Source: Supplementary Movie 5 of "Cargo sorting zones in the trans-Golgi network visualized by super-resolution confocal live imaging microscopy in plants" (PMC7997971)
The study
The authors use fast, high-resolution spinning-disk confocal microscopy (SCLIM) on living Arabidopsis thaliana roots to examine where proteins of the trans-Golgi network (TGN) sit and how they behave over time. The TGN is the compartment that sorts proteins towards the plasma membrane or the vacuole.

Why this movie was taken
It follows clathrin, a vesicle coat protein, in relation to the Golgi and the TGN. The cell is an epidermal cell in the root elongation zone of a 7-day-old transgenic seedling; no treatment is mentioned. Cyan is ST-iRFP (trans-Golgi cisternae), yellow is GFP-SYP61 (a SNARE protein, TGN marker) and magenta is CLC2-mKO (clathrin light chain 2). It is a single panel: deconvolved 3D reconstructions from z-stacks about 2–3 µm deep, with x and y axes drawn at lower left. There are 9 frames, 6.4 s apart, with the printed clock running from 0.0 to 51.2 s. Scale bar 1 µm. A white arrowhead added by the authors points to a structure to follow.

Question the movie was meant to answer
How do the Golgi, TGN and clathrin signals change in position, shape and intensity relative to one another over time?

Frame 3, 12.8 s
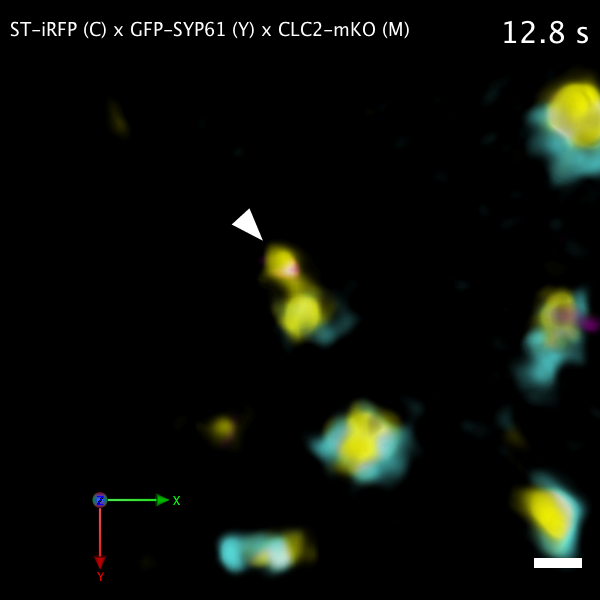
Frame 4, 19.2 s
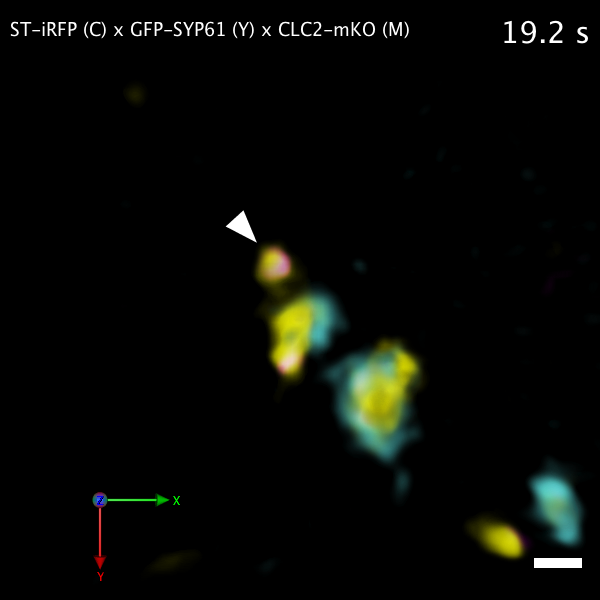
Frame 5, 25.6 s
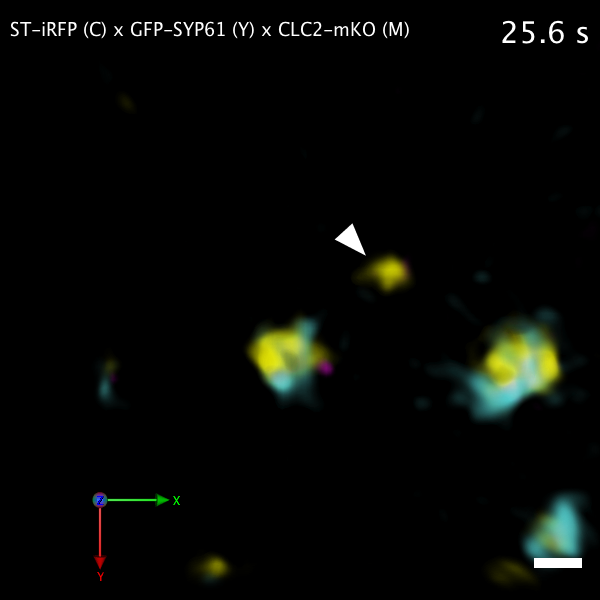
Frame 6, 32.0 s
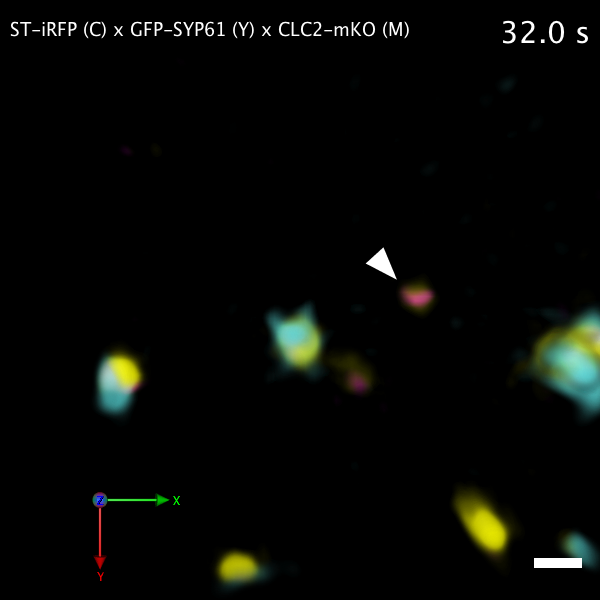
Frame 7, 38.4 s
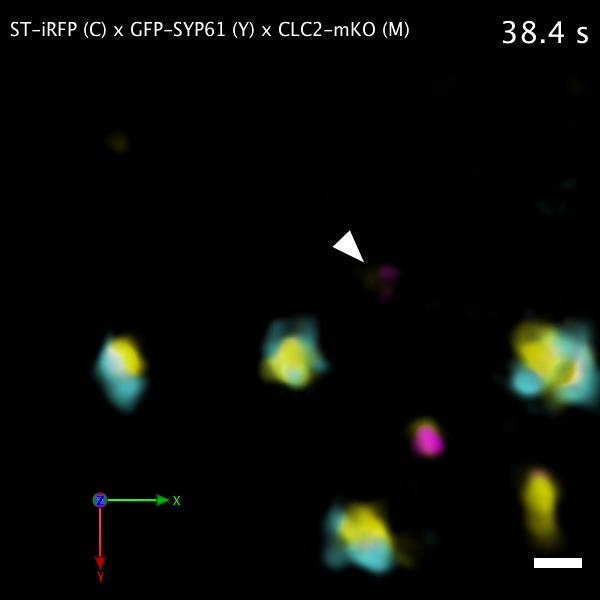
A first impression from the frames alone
Clathrin on the released TGN may come in two waves, with a nearly bare stage between. Seen: clathrin covers much of the distal lobe at 19.2 s, is only an edge trace on the arrowed free body at 25.6 s, covers most of a smaller, SYP61-poorer body at 32.0 s, and outlasts SYP61 as faint specks at 38.4 s. SYP61 stayed about equal from 19.2 to 25.6 s, so leaving the imaged depth does not easily explain the clathrin dip. Inference: an early coat could act around separation and a second coat could consume or sort the remaining membrane, possibly with SYP61 excluded. A simple maturation sequence would predict steadily rising clathrin. Rotation of a one-sided coat, or a wrong match across the roughly 2.4 µm jump, could mimic the dip.

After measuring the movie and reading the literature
Clathrin gap on released TGN probably display effect
In this movie clathrin seems to leave one freed piece of plant sorting compartment and then return, but the authors' figure of the same single event shows clathrin patches still there at the "bare" moment, and their intensity plot simply declines.

The deciding test, clathrin integrated through the raw z-stacks, could not be run, so this verdict rests on rendered movies and the authors' own plot of one event.

A SYP61-positive lobe of the TGN pulls away from its Golgi-associated parent and becomes free. The first reader described the rendering accurately. Magenta on the lobe is strong at 19.2 s, falls about ten-fold at 25.6 s and returns about seven-fold at 32.0 s, while yellow falls only 12% across the first step. At 38.4 s faint clathrin specks outlast SYP61. The dip survives threshold changes. Whole-field magenta is also low at 25.6 s, but a bright speck beside the parent shows the channel was not lost.

The two-wave inference is not supported. Fig. 6 shows this same event by channel. At 25.6 s the clathrin panel and enlargement have two patches on the edges of the SYP61 body, where the movie shows a trace of one. The intensity plot for the free TGN, read by eye, goes from about 0.93 at 19.2 s to 0.73, 0.63 and 0.43, with no trough. In 1 of 1 event, then, the movie's ten-fold fall is not what the authors measured. Why the two differ (blended rendering, contrast, viewing side) is untested. Against this, the figure's 25.6 s patches also look rather small, so a modest real dip or redistribution remains possible.

SYP61 falls by about half in Fig. 6c from 25.6 to 32.0 s. Clathrin on a fading body would appear to cover more of it without new recruitment; this is inference.

Movie 6 follows the same two proteins every 4.4 s, and I measured three releases. None of the three is a simple decline. Event B rises from 36.4k to 49.2k with no dip. Event A goes 41.9k, 28.8k, 41.1k, 19.6k: a 31% dip with recovery, but never bare. Event D has two nearly bare frames, then 20.3k, then irregular values between 7.7k and 13.8k. In D, SYP61 also dips and recovers, so movement in depth is a plain alternative, though not proved. A bare stage with a rise is thus 1 of 3, which leaves a small probability open.

The source paper already reports that clathrin leaves with the free TGN, stays for a time and fragments with SYP61, and plots SYP61 being lost first. In yeast, clathrin builds up gradually and peaks after Sec7. I conclude that the dip is real in the movie's pixels but probably exaggerated by display (about 80%), with little new biology left.

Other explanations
1) Real loss and regain of clathrin (two coats): about 7%. For: the large rendered dip; Movie 6 event D, magenta 1,359, 1,228, then 20,272 at 215.6, 220.0, 224.4 s. Against: Fig. 6c has no trough and Fig. 6b shows patches; in event D SYP61 also dips and recovers (24.2k, 15.6k, 24.5k), as movement in depth could give; events A and B have no bare stage. 2) Rotation of a one-sided coat with constant clathrin: a likely contributor, not separable from the main reading, not measured. 3) Wrong match across the 2.3 µm jump: about 5%. The authors' arrowheads and boxes follow this body and no other free yellow body lies near, but 6.4 s sampling cannot prove identity. 4) Partial loss from the 2-3 µm imaged depth as sole cause: about 5%; yellow stays nearly equal, but clipping of one side is possible.

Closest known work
Nearest: PMC7997971 (source, opened, passages read): same event, quantified; clathrin declines without trough and outlasts SYP61. Nothing is left as new beyond an unexplained rise in 1 of 3 Movie 6 releases. PMC6703704 (yeast TGN by SCLIM, opened, passages read): clathrin first appears as several small dots on a Sec7 compartment, rises gradually and peaks after Sec7; similar late enrichment, different organism, no two-wave behaviour in the passages read. PMC13491243 (clathrin in plant secretion, opened, passages read): discusses AP-1 vesicles retrieving SNAREs from mature free TGN; no time course of this kind in the passages read. PMC10996651 (AP-1 on post-Golgi carriers in HeLa): abstract only, a check, a lead.

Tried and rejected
Could not be run: raw-stack integration, rotation tracking, faster sampling. Threshold changes (8, 15, 30) do not remove the rendered dip. Whole-channel loss at 25.6 s: field total is low but a bright speck persists, so rejected as full cause. Arrowhead hiding the missing patch: it does not overlap the body, rejected. A check returned nothing and was rerun as 28. Automatic nearest-to-arrow tracking in Movie 6 missed or merged bodies and was replaced by hand-placed seeds; there the event D values at frames 48-49 precede separation and the frame 51 peak of 199 is probably an arrowhead edge.

